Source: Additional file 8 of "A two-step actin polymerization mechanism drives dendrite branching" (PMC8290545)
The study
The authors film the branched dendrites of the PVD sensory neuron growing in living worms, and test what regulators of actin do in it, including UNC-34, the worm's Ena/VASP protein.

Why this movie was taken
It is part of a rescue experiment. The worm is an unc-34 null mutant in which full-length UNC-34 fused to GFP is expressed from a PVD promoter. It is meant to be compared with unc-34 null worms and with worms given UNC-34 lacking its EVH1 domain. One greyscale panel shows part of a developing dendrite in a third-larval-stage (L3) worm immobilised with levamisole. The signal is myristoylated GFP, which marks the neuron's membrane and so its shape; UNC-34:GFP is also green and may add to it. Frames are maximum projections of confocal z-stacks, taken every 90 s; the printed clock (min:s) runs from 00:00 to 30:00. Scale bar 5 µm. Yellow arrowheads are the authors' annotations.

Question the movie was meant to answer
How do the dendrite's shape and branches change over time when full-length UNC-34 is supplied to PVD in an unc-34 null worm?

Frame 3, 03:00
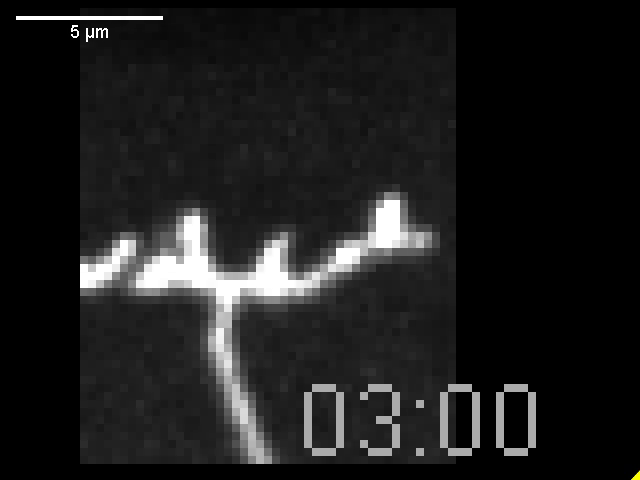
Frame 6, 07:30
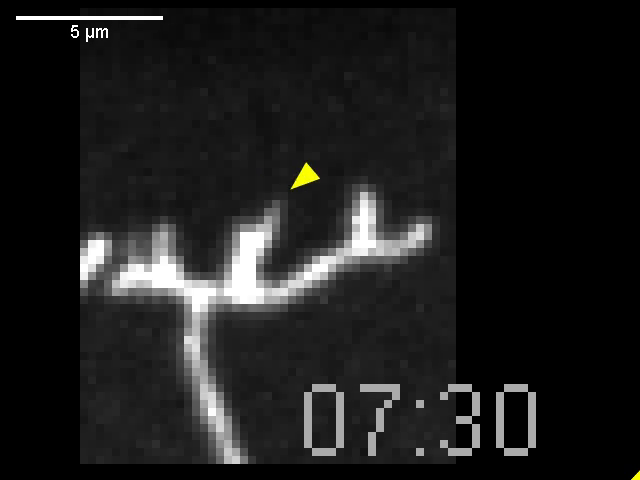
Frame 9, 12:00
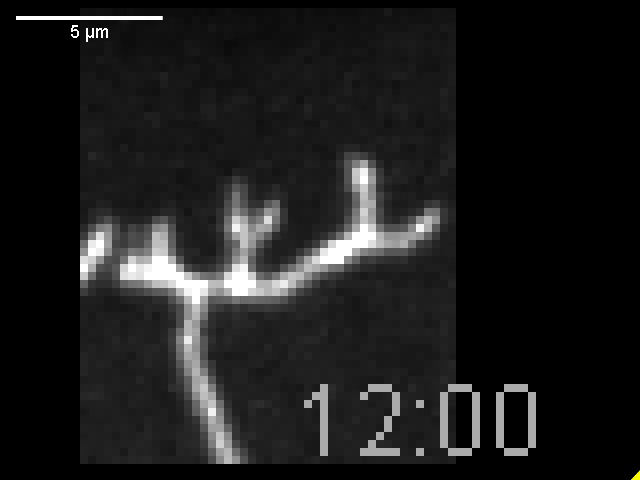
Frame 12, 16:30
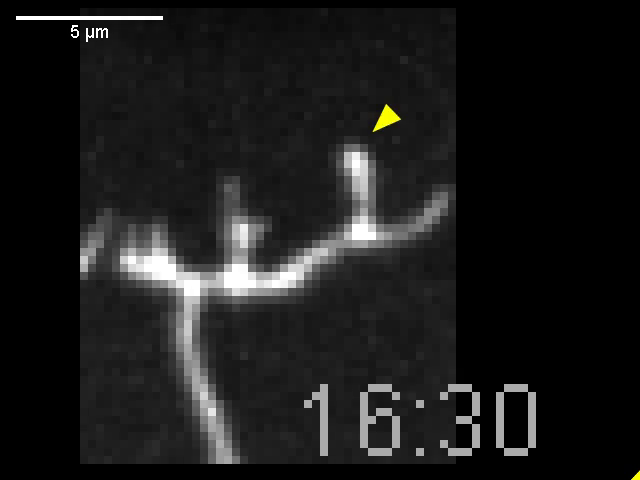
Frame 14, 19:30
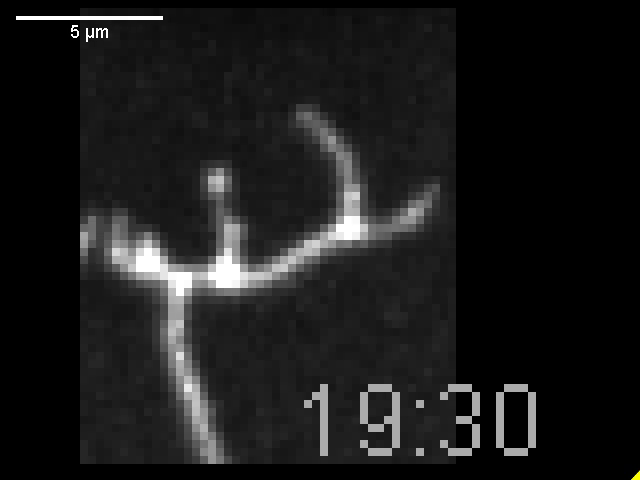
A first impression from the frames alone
The dendrite fills a site with signal before a thin tip shoots out, at four separate sites. Seen: the same order recurs at four sites. The far tertiary end is a thick lobe at 04:30 and a thin tip by 06:00. The middle branch is a thick column at 04:30-06:00 and has an oblique tip at 07:30. The far outgrowth carries a bulb at 15:00-16:30 and a thin curved tip at 18:00. The shorter arm's branch is a saturated column at 21:00 and a thin process at 22:30. The thick part empties or narrows as the thin part appears. Inference: a local store of membrane, and perhaps UNC-34:GFP, is converted into length within one or two frames, so the swelling would be a loading step and not a failed tip. Established: Ena/VASP proteins promote actin filament elongation, so full-length UNC-34 could act at the conversion step. Membrane and UNC-34 share one channel here, so what is loaded is unknown.

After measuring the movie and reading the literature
Dendrites swell, then sprout: the paper's own finding
Worm nerve branches often thicken shortly before a thin tip grows out, which the authors themselves report for this very movie; the added idea that the thick part is a store used up to make the tip fails as a rule, because only one of ten emptying tips grew by the length the authors require.

The stronger claim, that each swelling is a store emptied into a thin tip, fails as a rule. Tracking four branches through the movie, a bright tip emptied in one frame ten times, and once did that coincide with growth of at least 0.8 µm, the authors' own filopodium threshold: the far outgrowth at 18:00. The shorter arm at 22:30 comes close, with 0.66 µm. In both, total signal changes little (-11% and +2%), but clipped pixels make that inexact.

The other two named sites do not show exchange. The far tertiary end is still a lobe at 06:00 when its tip is already faintly out, and it empties over three frames with no net growth. The middle column is fullest when its oblique tip appears at 07:30, and later loses nearly half its signal at almost constant height.

The weaker claim, that a swelling comes before or with a thin tip, is visible at all four sites. Both growth steps that pass threshold left a bright tip. Bright tips are so common in this movie, 57 of 84 branch-frames, that this would happen by chance nearly half the time, so the movie alone does not prove the link. A further automated test found no excess brightness where protrusions began and no general emptying as they formed, though it is biased by the bright shafts.

The link rests on the paper. Its legend for this movie says the arrowheads show filopodia emerging from swellings, and Figure 6C prints this dendrite. It reports wider dendrites 1-2 minutes before branching, F-actin in swellings, and UNC-34:GFP peaking one minute before outgrowth. Without UNC-34, swellings persist and filopodia are lost; full-length UNC-34 partly restores filopodia without changing swelling number. Figure 7 draws the step from swelling to filopodium through UNC-34. The reader's suggestion that UNC-34 acts at a conversion step is therefore the paper's model, supported there and untested in this single-colour movie. Swellings also appear in the wild-type, null and EVH1-deleted movies, as the paper says.

Fly studies report actin gathering at branch sites shortly before outgrowth. What is left beyond print is a transfer of membrane from swelling to tip. Two of ten candidate events, one of them below threshold, in a clipped movie sampled every 90 s cannot establish it. The finding is real in its ordinary part, already in the source paper, and of low interest.

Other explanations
(a) Swelling is a store of membrane and/or UNC-34 spent on length. Against: 1 of 10 tip emptyings gave growth of at least 0.8 µm; site 1 empties with no growth; site 2 is fullest while its tip is out, then loses nearly half its signal without growth. For: near-constant totals at sites 3 and 4, with saturation making this inexact. About 5% as a general rule, 20% as a contribution at some tips.
(b) Mobile patches of signal with partly coincidental timing. For: patches shift along the tertiary shaft; filling peaks precede extension 3/14 vs 9/113 other peaks here, 18/95 vs 83/660 pooled over four movies (peaks not independent, detector weak); 57/84 bright-tip frames. Against: the paper's width and UNC-34 statistics. About 25% as a contributor.
(c) Display saturation, dimming, or a process turning out of the projection axis. For: 8-bit clipping, stem dimming, leftward drift. Against: local narrowing within one frame while the stem is unchanged or changes little (e.g. stem 436 to 442 at 16:30-18:00). About 10% as main cause.

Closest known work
PMC8290545 (source, opened, nearest): same order, same cell, same movie; only a signal-transfer test is missing.
PMC6168249 (opened in passages): moving actin blobs in Drosophila dendrites stall where branches emerge; F-actin marker, other animal.
PMC12516318 (opened in passages): F-actin rises about twofold in 60 s before outgrowth and extends into the branchlet; Spire with Rab11 proposed to deliver lipid; fly, supply rather than a spent store.
PMC6605669 (opened in passages): UNC-34 puncta at PVD tertiary tips, F-actin brightest near growing tips; about self-avoidance.
PMC5741660 (abstract only): actin waves do not boost neurite outgrowth.
Left as new: only the unproven transfer of membrane into length.

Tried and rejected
Tip tracking: 1 of 10 emptyings convert; counts against the store idea. The cut-offs (tip peak 150, 25% drop) were chosen by me after seeing the movie; the growth cut-off is the paper's.
New-protrusion test in four movies: local brightness beforehand at the 47th percentile (34-61) here, 7 of 13 events below the median, so no excess; this counts against filling as a requirement but the measure is biased because shafts outshine tips. Prior filling 0.71 (0.52-0.86) here vs 0.54 dEVH, 0.52 WT, 0.60 null, intervals overlapping. Brightness change during protrusion 0.48 (0.29-0.66) here, i.e. no general emptying; 0.72, 0.66, 0.80 in the others, i.e. sites tend to brighten. It recovered the visible cases at 18:00 (fill 0.93, change 0.00) and 22:30 (0.98, 0.02).
Fill-and-empty peak detector: 1 of 6 here and 0 of 23 in the other three movies followed by extension; missed most named events, so weak.
Not run: signal-transfer test on unsaturated two-colour data (none in this movie); conversion rate per genotype, blind. Movies 3, 4, 5, 7 not opened.

